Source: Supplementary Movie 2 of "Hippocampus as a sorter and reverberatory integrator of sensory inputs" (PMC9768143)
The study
The authors image calcium in hippocampal CA1 and CA3 cells of adult male mice through an implanted GRIN lens and miniature microscope, comparing floxed-NR1 littermate controls with knockouts lacking NMDA receptors in CA3. They pair a light cue (CS) with a footshock (US), or give either alone.

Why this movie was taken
It is the demonstration of imaging in head-fixed animals, where one stimulus is given alone, without free movement. Left, control (Ctrl); right, KO. Top, camera view of each mouse; bottom, grey-scale calcium movie of excitatory cells expressing G-CaMP7 (brighter when calcium rises). Labels name the session phase, for example ITI-2 (late inter-trial interval). Sessions last about 10 min, with ten 15 s lights or ten 3 s shocks, one every 45 s. Recorded at 20 Hz, played at 5x, with a printed clock; opens with a title card. Probably the light session; stimulus and region (CA1 or CA3) are not certain. No scale bar seen.

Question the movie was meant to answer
How does hippocampal cell activity vary across the phases of a single-stimulus session, and does it differ between control and KO mice?

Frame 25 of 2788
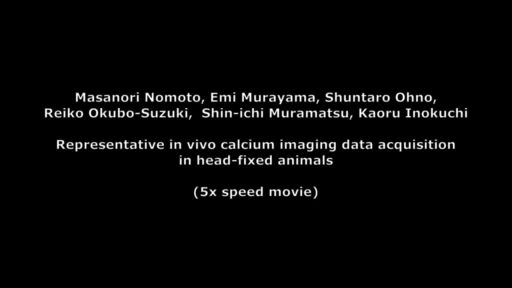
Hippocampal excitatory cells are the subject here. In the CA3–CA1 circuit, CA3 pyramidal cells receive cortical input directly and through dentate mossy fibres, excite one another through recurrent collaterals, and drive CA1 through Schaffer collaterals. When a pyramidal cell fires, especially in a burst, calcium enters through voltage-gated channels and G-CaMP7 brightens within a fraction of a second, then fades over roughly a second as calcium is cleared. Each flash therefore reports recent spiking, though single spikes may be missed, and 5x playback will make it look brief.

In the knockout, CA3 cells lack NR1, the obligatory NMDA receptor subunit. From other work, AMPA receptors still carry fast transmission, so these cells should still fire; what they lose is NMDA-dependent plasticity, notably at recurrent synapses, along with some slow synaptic current. Any difference could thus lie in which cells fire together and when, rather than in whether they fire at all. Head fixation removes most of the activity tied to moving through space, leaving a repeated single stimulus, probably light, to be compared with the intervals between.

Only the title card is present, confirming head-fixed calcium imaging; neither mouse nor any cell is visible, so baseline activity in both genotypes is still unknown.

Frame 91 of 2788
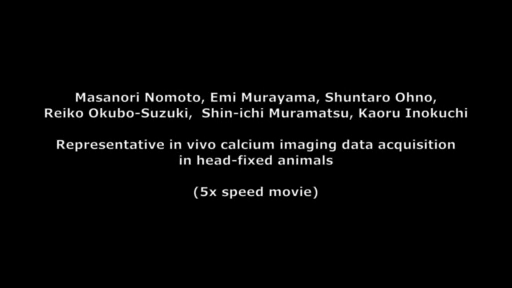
The hippocampal cells of both mice remain out of view, because the title card is unchanged. This interval therefore says nothing about firing in either genotype: the absence of G-CaMP7 flashes here is not neuronal silence, and no session time can be assigned to it. The expectation set out earlier, that CA3 cells without NR1 still fire but may differ in which cells are active together, is neither supported nor weakened. The first useful evidence will be each animal's activity before any stimulus, since a response to the light or shock can only be judged against that animal's own resting level.

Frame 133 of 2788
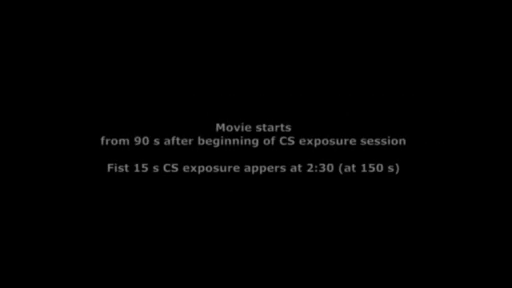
The hippocampal networks of both mice will be tested with the light alone: the new card names this a CS exposure session, which settles the earlier doubt between light and shock. With no footshock to pair with it, the light is a neutral sensory event. It probably reaches CA3 and CA1 through visual areas and entorhinal cortex, and any response may mix the light itself with novelty and arousal, which in other work often wane with repetition.

The card also puts the start of recording at 90 s and the first light at 150 s, so about 60 s of light-free activity should come first, roughly 12 s at 5x playback. Flashes in that window would be spontaneous firing, the resting level needed for each genotype, although the mice have already had 90 s of the session to settle. No cells are visible yet, so the effect of losing CA3 NR1 remains untested.

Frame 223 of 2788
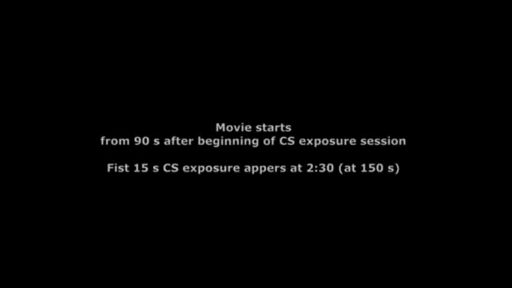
The hippocampal cells of both mice are still unseen, because the same card, giving the 90 s start and the first light at 150 s, fills this whole interval. No G-CaMP7 signal has been shown, so nothing can be said yet about resting firing in the control or the knockout, and none of the light-free baseline has been used up.

When cells do appear, the telling feature will probably be whether they brighten singly or together. Scattered flashes would suggest sparse independent firing, whereas many cells rising at once would suggest shared input or recurrent CA3 drive, the pathway whose plasticity the knockout should lose. A rise across the entire field, by contrast, could also come from out-of-focus neuropil or movement of the brain under the lens.

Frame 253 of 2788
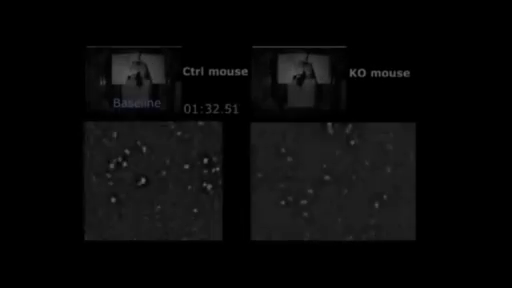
Hippocampal excitatory cells in both mice are now visible at rest, about 57 s before the first light, and in each animal a scattered minority probably hold raised calcium from recent spontaneous firing. With no light yet, this activity presumably comes from ongoing entorhinal and recurrent CA3 drive and from arousal. The G-CaMP7 signal sits in discrete, soma-sized spots on an even background rather than as a field-wide rise, which suggests individual cells rather than neuropil or brain movement.

The knockout has bright cells too, in line with AMPA-driven firing surviving NR1 loss, though if this is CA1 the imaged cells would keep their own NMDA receptors. The control shows more and brighter spots, some in tight groups, but one instant during a fade-in cannot establish a genotype difference: expression, focus and display scaling may differ between animals. Nor can it separate synchronous firing from neighbouring cells at different stages of calcium decay.

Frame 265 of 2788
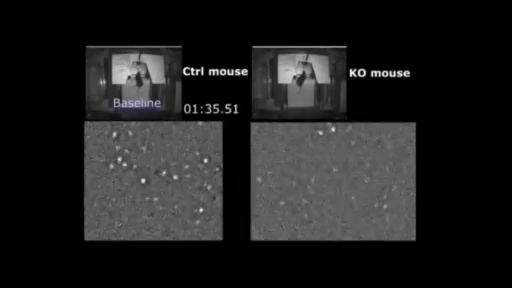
Both hippocampal networks are turning over their active cells during rest: over 3 s of session time, some cells fall quiet while others start firing. In the control, a cell low on one side fades, two neighbours near the top brighten early, another cell brightens by 1:34.5, and a pair beside the centre appears by 1:35.5. The central cell stays bright throughout; because G-CaMP7 usually decays over about a second, it is probably firing repeatedly rather than fading from one burst.

In the knockout, most of the initially active cells dim even though the fade-in brightens the whole picture, so their calcium is really falling. Two cells near the field edge are then bright by 1:35.5, showing that spontaneous activation persists. Onsets are staggered in both animals, with no population-wide burst. The control still has more strongly active cells, but 3 s from one mouse each cannot tie that to CA3 NR1 loss.

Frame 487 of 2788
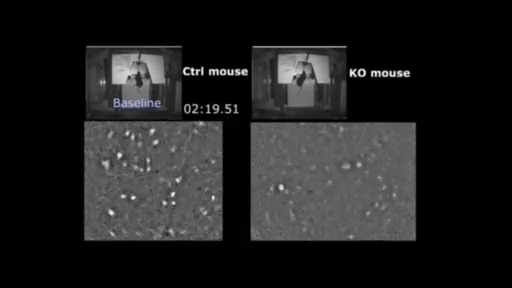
Both hippocampal networks keep reshuffling their active cells without any light, and each can recruit many cells within a second. The knockout makes the clearest such burst: a few faint cells at 2:04.5 become about 47 active ones at 2:05.5, spread across the field, and many stay bright for the next 2 s. So abrupt an onset fits a shared input volley or AMPA-driven recurrent excitation, as in the brief synchronous bursts known from resting hippocampus; losing CA3 NR1 has not abolished it.

In the control, compact groups of neighbouring cells flare at 1:50.5 and, elsewhere in the field, at 2:12.5. Each was dark a second earlier, so their cells start firing nearly together, although processes of fewer cells might mimic a cluster. Control activity is low at 1:57.5 and high at 2:19.5, about 10 s before the first light, when the knockout is sparse. The control's lead is therefore not constant, and swings this large mean that one bright moment after light onset would not by itself demonstrate a response.

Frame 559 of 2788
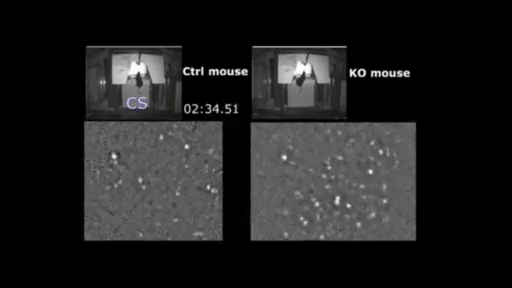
Both hippocampal networks now receive the first light, which comes on between 2:30.5 and 2:31.5, and only the knockout clearly rises. In the control, spontaneous firing runs down before the light, from many active cells at 2:26.5 to few by 2:30.5. Its cells are still few and mostly dim at 2:31.5, but a group along one side fires at 2:32.5 before the count falls again, so the light does not simply silence them. In the knockout, near silence at 2:30.5 gives way to many faint cells at 2:31.5 and about 33 active ones at 2:34.5, several strongly bright, reversing the control's earlier lead.

The knockout's peak, about 3 s after the light appears, is later than a fast sensory volley would be and might reflect arousal or weaker inhibitory restraint. However, this network recruited even more cells at 2:05.5 without light, so a spontaneous swing could explain it. Repeated lights must show whether the rise is stimulus-locked.

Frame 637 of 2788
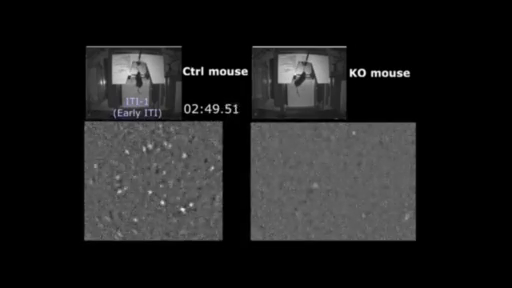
The knockout's hippocampal cells build to a large burst late in the light while the animal moves, then fall nearly silent. Few cells are bright at 2:36.5, but recruitment grows from 2:39.5 to a peak of about 65 active cells at 2:42.5, a largely different set from 2:34.5. The mouse swings its body from 2:39.5 through 2:45.5, so movement-related arousal probably drives much of this burst; brain motion may add to it, since smeared and paired bright and dark spots appear at 2:41.5. The count has already dropped to about 17 by 2:44.5 with the light still on and stays near zero until about 2:50.5, so the collapse starts before offset and cannot be blamed on losing the light.

The control's low activity is not sustained inhibition either: several cells are bright by 2:39.5, a tight cluster fires strongly at 2:41.5, and many scattered cells are active at 2:49.5, after a lull at 2:47.5. That reverses the genotype contrast, and one light cannot separate a stimulus effect from spontaneous swings.

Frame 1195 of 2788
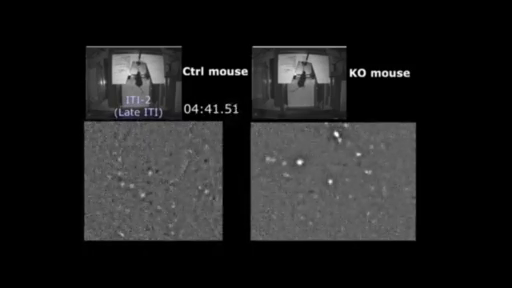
Both hippocampal networks have now been through the second and third lights, and neither animal repeats its first-light pattern. Control cells fire at 4:02.5 and 4:08.5 during the third CS, so its early quiet at the first light was probably a chance trough. Many more fire within about a second or two of each offset, 49 at 3:31.5 and 47 at 4:16.5, which might be an offset response.

The knockout falls nearly silent through most of the second light, then surges to about 41 cells at 3:29.5 with the light still on. In the third it peaks at 4:06.5 and is down to 4 by 4:12.5, before offset. In both cases its body moves just before or during the rise, as in the late burst of the first light, so arousal or movement tracks this network better than the light does. After the third offset it is sparse at 4:19.5 but has over 20 active cells at 4:20.5, so CA3 NR1 loss spares rapid spontaneous recruitment. Both mice continue to fluctuate into the late interval.

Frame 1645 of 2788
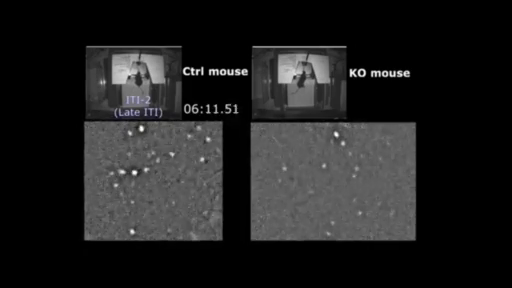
Both hippocampal networks are active soon after the fourth and fifth lights come on, hinting at a brief onset response. At the fourth, the control has about 40 active cells at 4:46.5 and the knockout rises from a few to 25, then falls to 1–3 by 4:51.5 with the light still on. At the fifth, the knockout goes from about a dozen cells at 5:31.5 to 35, many strongly bright, at 5:32.5, as the control's brightest cells also multiply. Arousal or detection of change, then adaptation or feedback inhibition, could produce such a transient, and the knockout's share in it suggests that CA3 NMDA receptors are not essential. The control's part is less secure, because it already had about 44 active cells at 5:29.5, just before the light.

Between lights the control is strongly active just after the fourth offset, at 5:00.5–5:03.5, before a knockout burst of nearly 40 cells at 5:04.5. After the fifth the control waits until 5:49.5 to burst, then stays active past 6:00.5, while the knockout fires in modest, changing groups. Offset responses, if any, are irregular; reverberation or a spontaneous swing could sustain the control.

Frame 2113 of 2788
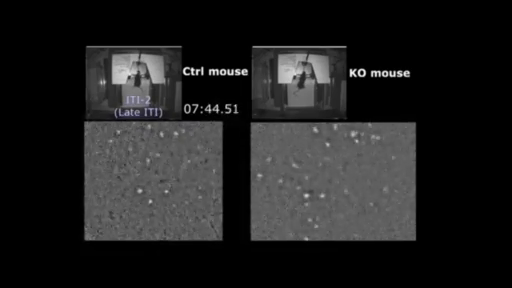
Both hippocampal networks respond unevenly to the sixth and seventh lights. At the sixth neither surges at onset: activity sinks to near silence in the knockout at 6:20.5 and few control cells at 6:21.5, then both rise together at 6:23.5–6:24.5, mid-light, a coincidence that argues for caution over any shared event.

At the seventh the knockout makes a strong early burst, from about 2 active cells at 7:00.5 to 41, many very bright, at 7:02.5, staying high for some 3 s. The control is already active at 7:00.5, dips, and peaks only at about 7:08.5–7:09.5. The knockout's burst, some 2 s after onset, shows no sign of habituation and needs no CA3 NMDA receptors; change detection or arousal could drive it.

At offset the control jumps from 3 cells at 7:14.5 to 41 at 7:15.5, as an offset response or released inhibition would predict. The knockout does not share this jump, since its activity had already risen by 7:12.5 with the light on. Later control activity swings widely, and by 7:44.5 the knockout has slightly more active cells.

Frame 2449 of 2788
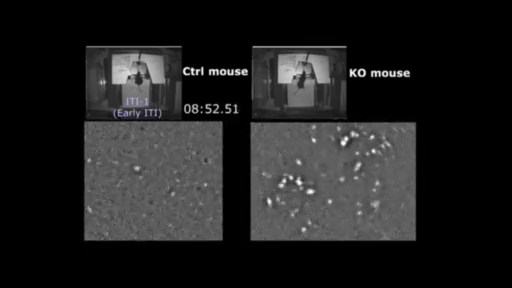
Both hippocampal networks are recruited early in the eighth and ninth lights, which supports a modest onset response. At the eighth the control climbs from about 14 active cells at 7:44.5 to 50 at 7:49.5, and the knockout from 18 to 36. At the ninth both reach about 40 at 8:32.5 and have subsided by 8:36.5. Novelty, arousal or detection of change could bring in cells this way, through AMPA-driven excitation that survives CA3 NR1 loss. The ninth rise, however, had begun by 8:29.5, just before the light, so chance may have contributed.

Bursts of the same size also come without light. The control has about 66 active cells at 8:05.5 while the knockout is sparse, the knockout surges to about 44 at 8:09.5, both are active at 8:18.5, and by 8:52.5 dozens of knockout cells fire in two loose groups while the control has only a few. The light is thus at most one of several drives onto networks that burst spontaneously.

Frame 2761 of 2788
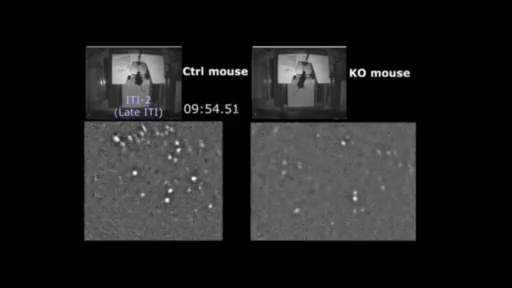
Both hippocampal networks again become more active early in the tenth and last light, but not in step. The knockout has about 35 active cells at 9:15.5 and 40 at 9:16.5, from a base already near 26, and the control rises later, to 44–49 at 9:17.5–9:18.5. The knockout then falls to about 3 by 9:20.5, a transient that suits arousal or change detection followed by adaptation.

Late in the light the knockout surges again, from about 14 cells at 9:25.5 to 54 at 9:29.5, in loose groups. Its body moves at about 9:25.5, just before, so movement-related arousal is again a likely trigger. The control jumps to 47 at 9:30.5, as the light goes off, as it did after the seventh, but knockout activity is falling from its peak, so any offset response is seen in the control alone.

The knockout quietens by 9:37.5 and recovers by 9:43.5, and the control reaches 58 at 9:53.5. Bursts this late argue against a general rundown. Any genotype effect on co-firing would need cell-by-cell analysis across animals.

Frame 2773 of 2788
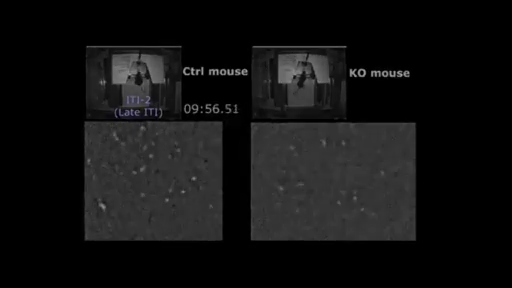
Both hippocampal networks are still exchanging active cells as the recording ends, with no light on. In the control, much of the strong group along one edge fades over 2 s, while a cluster on the opposite side appears at 9:55.5 and persists, and a pair near the centre brightens by 9:56.5. In the knockout, a row of cells near one border is almost gone within 1 s, about the pace of G-CaMP7 decay after a burst. A central pair dims more slowly, and a few other cells brighten by 9:56.5.

The picture is fading out, so only these new onsets, which run against it, and the early selective losses can be read as calcium changes; the overall dimming is not quieting. Ongoing AMPA-driven excitation and shared input probably sustain this rotation in both genotypes. The control keeps more active cells here, but given earlier reversals, this pair of mice cannot show what CA3 NR1 loss changes.

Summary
Hippocampal excitatory cells in both mice fire sparsely and in changing subsets, and each G-CaMP7 flash probably reports a recent burst of spikes. CA3 recurrent and Schaffer collateral synapses, together with entorhinal input, presumably drive this activity, mostly through AMPA receptors. Both networks are already active from 1:32.5, before any light, and can go from near silence to dozens of cells within a second or two (knockout, 2:05.5).

Ten lights follow, 45 s apart. The first brings a knockout rise at 2:34.5 and its largest burst, about 65 cells, at 2:42.5 while the mouse moves; later lights do not repeat this contrast. Many later onsets bring a brief rise within a few seconds (both mice at 5:32.5, 7:49.5 and 8:32.5; knockout at 7:02.5; control at 9:18.5), but bursts as large occur without light (control 8:05.5, knockout 8:52.5). Strong firing near the end argues against rundown, and subsets are still turning over at 9:56.5.

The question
This movie answers the question only partly. Average activity hardly differs between phases: about 30 active cells per frame at baseline, 26 during light, 29 early and 25 late in the intervals for the control, and about 20, 19, 18 and 15 for the knockout. Within the light, the first few seconds stand out. Counts 1–5 s after onset exceed the preceding 5 s by about 7 cells in each mouse, in seven of ten lights for the control and eight for the knockout, more than random times usually give, though less clearly for the brightest cells. A similar rise after offset appears in the control only.

The control has more active cells in about three quarters of frames, but expression, focus, field and display scaling may differ. Both mice co-activate cells nearly twice as unevenly as shuffled timing predicts, to a similar degree, so the deletion does not abolish co-firing here. One mouse per genotype leaves any genotype effect undecided.

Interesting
First, both networks may respond to light onset. Arousal or change detection could do this without CA3 NMDA receptors. My confidence is moderate, because ten lights are few and spontaneous bursts are common; more animals and a no-light session would test it. The control's offset rise (7:15.5, 9:30.5) is less certain.

Second, activity tends to follow body movement by 1–2 s in both mice. The correlation is weak (about 0.15–0.19), but large knockout bursts late in the first and second lights accompany or follow movement. Arousal is a likely cause; brain motion is a rival. Pupil, movement and field potential recordings, which would also show sharp-wave ripples, could separate them.

Third, neighbouring cells sometimes flare as tight clusters (control 1:50.5, 2:12.5). Across the session, however, nearby cells are correlated barely more than distant ones, so these are probably occasional events rather than a standing local organisation. Cell extraction and two-photon imaging would test it.

